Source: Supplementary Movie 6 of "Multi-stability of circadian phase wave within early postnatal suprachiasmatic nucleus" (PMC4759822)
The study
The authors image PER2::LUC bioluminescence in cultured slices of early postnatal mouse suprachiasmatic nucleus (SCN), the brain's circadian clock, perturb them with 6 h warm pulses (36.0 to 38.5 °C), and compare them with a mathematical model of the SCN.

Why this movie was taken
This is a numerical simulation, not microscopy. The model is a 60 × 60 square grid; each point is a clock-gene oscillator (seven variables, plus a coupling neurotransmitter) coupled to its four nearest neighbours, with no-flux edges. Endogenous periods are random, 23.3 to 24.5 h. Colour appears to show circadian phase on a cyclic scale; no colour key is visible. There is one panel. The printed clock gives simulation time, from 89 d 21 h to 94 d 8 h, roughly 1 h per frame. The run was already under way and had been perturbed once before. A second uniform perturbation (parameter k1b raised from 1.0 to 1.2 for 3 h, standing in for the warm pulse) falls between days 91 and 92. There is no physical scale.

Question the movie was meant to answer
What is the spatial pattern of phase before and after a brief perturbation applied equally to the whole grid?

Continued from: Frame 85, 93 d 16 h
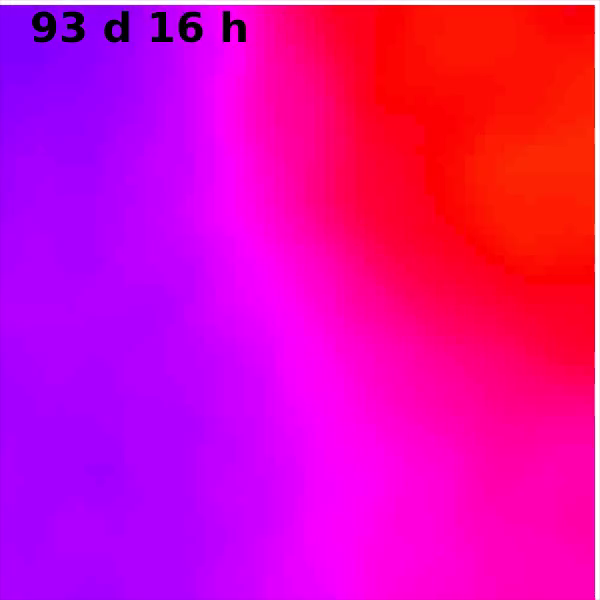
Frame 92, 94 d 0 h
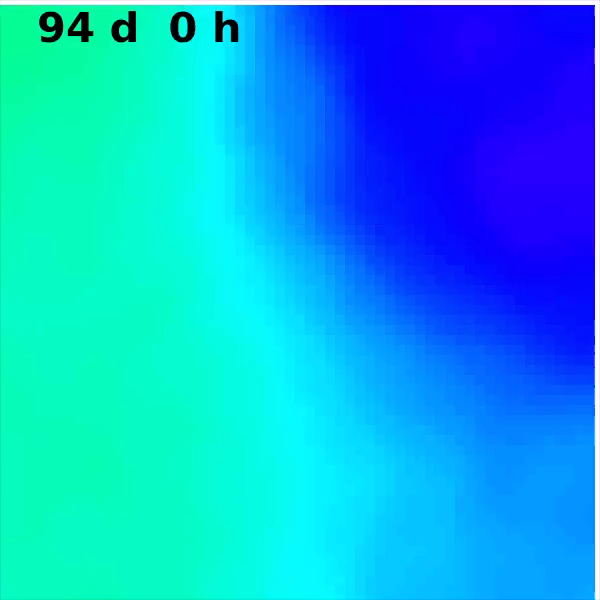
The clock cells keep the same frequency-locked, one-way phase order, now about two and a half days after the pulse. Over these 8 h every domain advances by about a third of a cycle. The late domain still trails most of the largest by 5 to 5.5 h, the intermediate cells by about 2.5 h, and the full spread stays just above 6 h. Any narrowing is too small to separate from reading error.

The phase that the largest domain holds at about 93 d 18 h reaches the late domain at 94 d 0 h, after crossing the intermediate cells and the border slope. The whole sheet occupies only about a quarter of the cycle, so no closed circuit of phase exists. With such shallow differences between neighbours, local coupling probably keeps the cells' rhythms matched while erasing the remaining lag only slowly. The unchanged lags therefore support a lasting switch from rotation to a one-way wave, rather than a brief disturbance.

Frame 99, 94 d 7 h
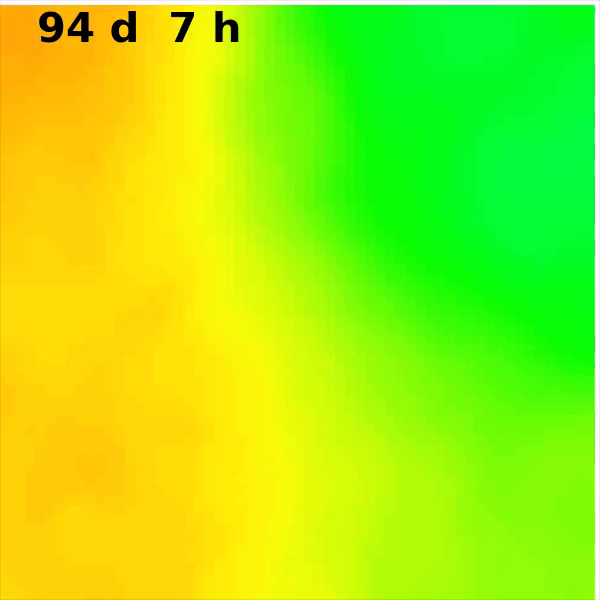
The clock cells remain frequency-locked in the one-way phase order, nearly three days after the pulse. Every domain advances by about 7.7 h of phase in about 7.6 h, a normal pace for cells with a period near 23.5 h. The late domain still trails most of the largest by just over 5 h and the intermediate cells by about 2.5 h, and the full spread stays just above 6 h. These lags match those at 93 d 3 h to within about 0.1 h, so any erosion by coupling across the shallow slope is too slow to see in a day.

Within the largest domain, small irregular patches differ by only a fraction of an hour, probably random period differences that coupling holds in check but does not erase.

No circuit of phase has re-formed. Before the pulse the sheet held every phase around a rotating pivot; now it spans about a quarter of a cycle. A uniform stimulus thus reorganized the network, most plausibly because cells at different circadian times responded differently.

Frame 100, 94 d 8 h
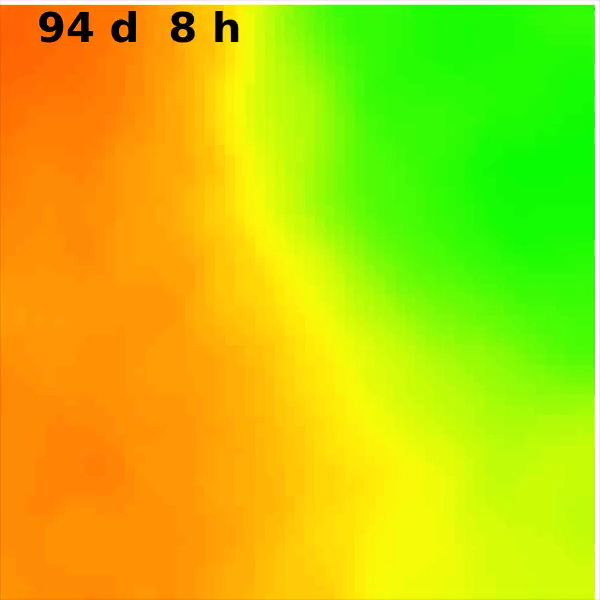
The clock cells end the run in the same frequency-locked, one-way phase order. All domains advance by about one twenty-second of a cycle between these last frames, the ordinary step for cells with a period near 23.5 h. The full spread stays near 6.3 h, so the lags show no sign of easing.

The wave's speed still follows the local phase gradient. One phase shifts by only four or five cells across the steep border, but by about a dozen where it enters the shallow intermediate region. This fits neighbours reaching the same phase in turn, with nothing needing to travel.

Before the pulse, phase circled a singularity; afterwards it is an open gradient, neither rotating nor fully synchronous. In this model an equal stimulus removed the rotation, probably through strong phase resetting that drew every part of the cycle into a narrow range. One run cannot show whether a pulse at another time would do the same, or whether the gradient eventually vanishes.

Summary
The simulated clock cells run near-24 h gene feedback loops and sense a transmitter from four neighbours, so they agree locally while the sheet can hold several global phase orders. From 89 d 21 h to 91 d 6 h, the cells sustained a rotating phase wave around a nearly fixed singularity, turning about once per circadian cycle. At 91 d 6 h, k1b rose in every cell for about 3 h. By 91 d 9 h, cells had shifted unequally, a sharp break had formed at the upper seam, and the singularity had begun to move along it. By 91 d 11 h the singularity was gone; by 91 d 13 h a fast-running strip had slipped past antiphase with the largest domain and joined the late domain. The break softened into a slope by 91 d 15 h. Phase spread fell from over 8 h at 91 d 13 h to about 6.4 h at 91 d 22 h, then held there to 94 d 8 h as a locked, one-way wave.

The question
The movie answers clearly for this run. Before the perturbation, the cells hold every circadian phase, arranged around one singularity as a rotating wave (89 d 21 h, 90 d 22 h). Afterwards, they span only about a quarter of the cycle in an open gradient: phase sweeps one way from the largest domain to the late one, without circling (91 d 13 h, 92 d 13 h, 94 d 8 h). The equal stimulus thus removed rotation but did not synchronize the sheet. The movie answers partly how: every cell passed one reference phase between about 91 d 10 h and 91 d 18 h, so a full cycle of old phases was drawn into a narrow range. The singularity moved about six cells along the break before vanishing; its exit is not resolved. One run cannot show dependence on pulse timing or whether the gradient lasts.

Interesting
First, the pulse acted like strong, type-0 resetting, which is known from mammalian cells and tissues [PMC5513448]. The largest domain's interior reached the reference phase about 2 h late, cells beyond the upper seam about 2 h early, and strip cells returned after only about 10 h instead of nearly 24. I am fairly confident of the mapping, less so that single cells would do this without coupling. Pulse uncoupled cells at every phase, with larger and smaller k1b steps.

Second, the break lies on the reference phase itself, and each cell holds one pace from 91 d 6 h until it next passes that phase, unaffected by the end of the pulse. Phase is therefore probably interpolated between expression landmarks, so the strip's threefold speed and the singularity's path may be partly constructed. Plot all seven variables for cells across the break, and compute phase from instantaneous state.

Third, a small leading patch in the largest domain, about 0.3 h ahead at 90 d 22 h, was almost erased by 91 d 12 h and had regained about half that lead in the same place by 94 d 8 h. It probably marks a cluster of short-period cells whose offset rebuilds over days. The large gradient looks different in origin: in the companion simulation movie, before its pulse at day 46, the region that is now late led by about 3 h. Compare both with the assigned periods, or shuffle them and rerun.

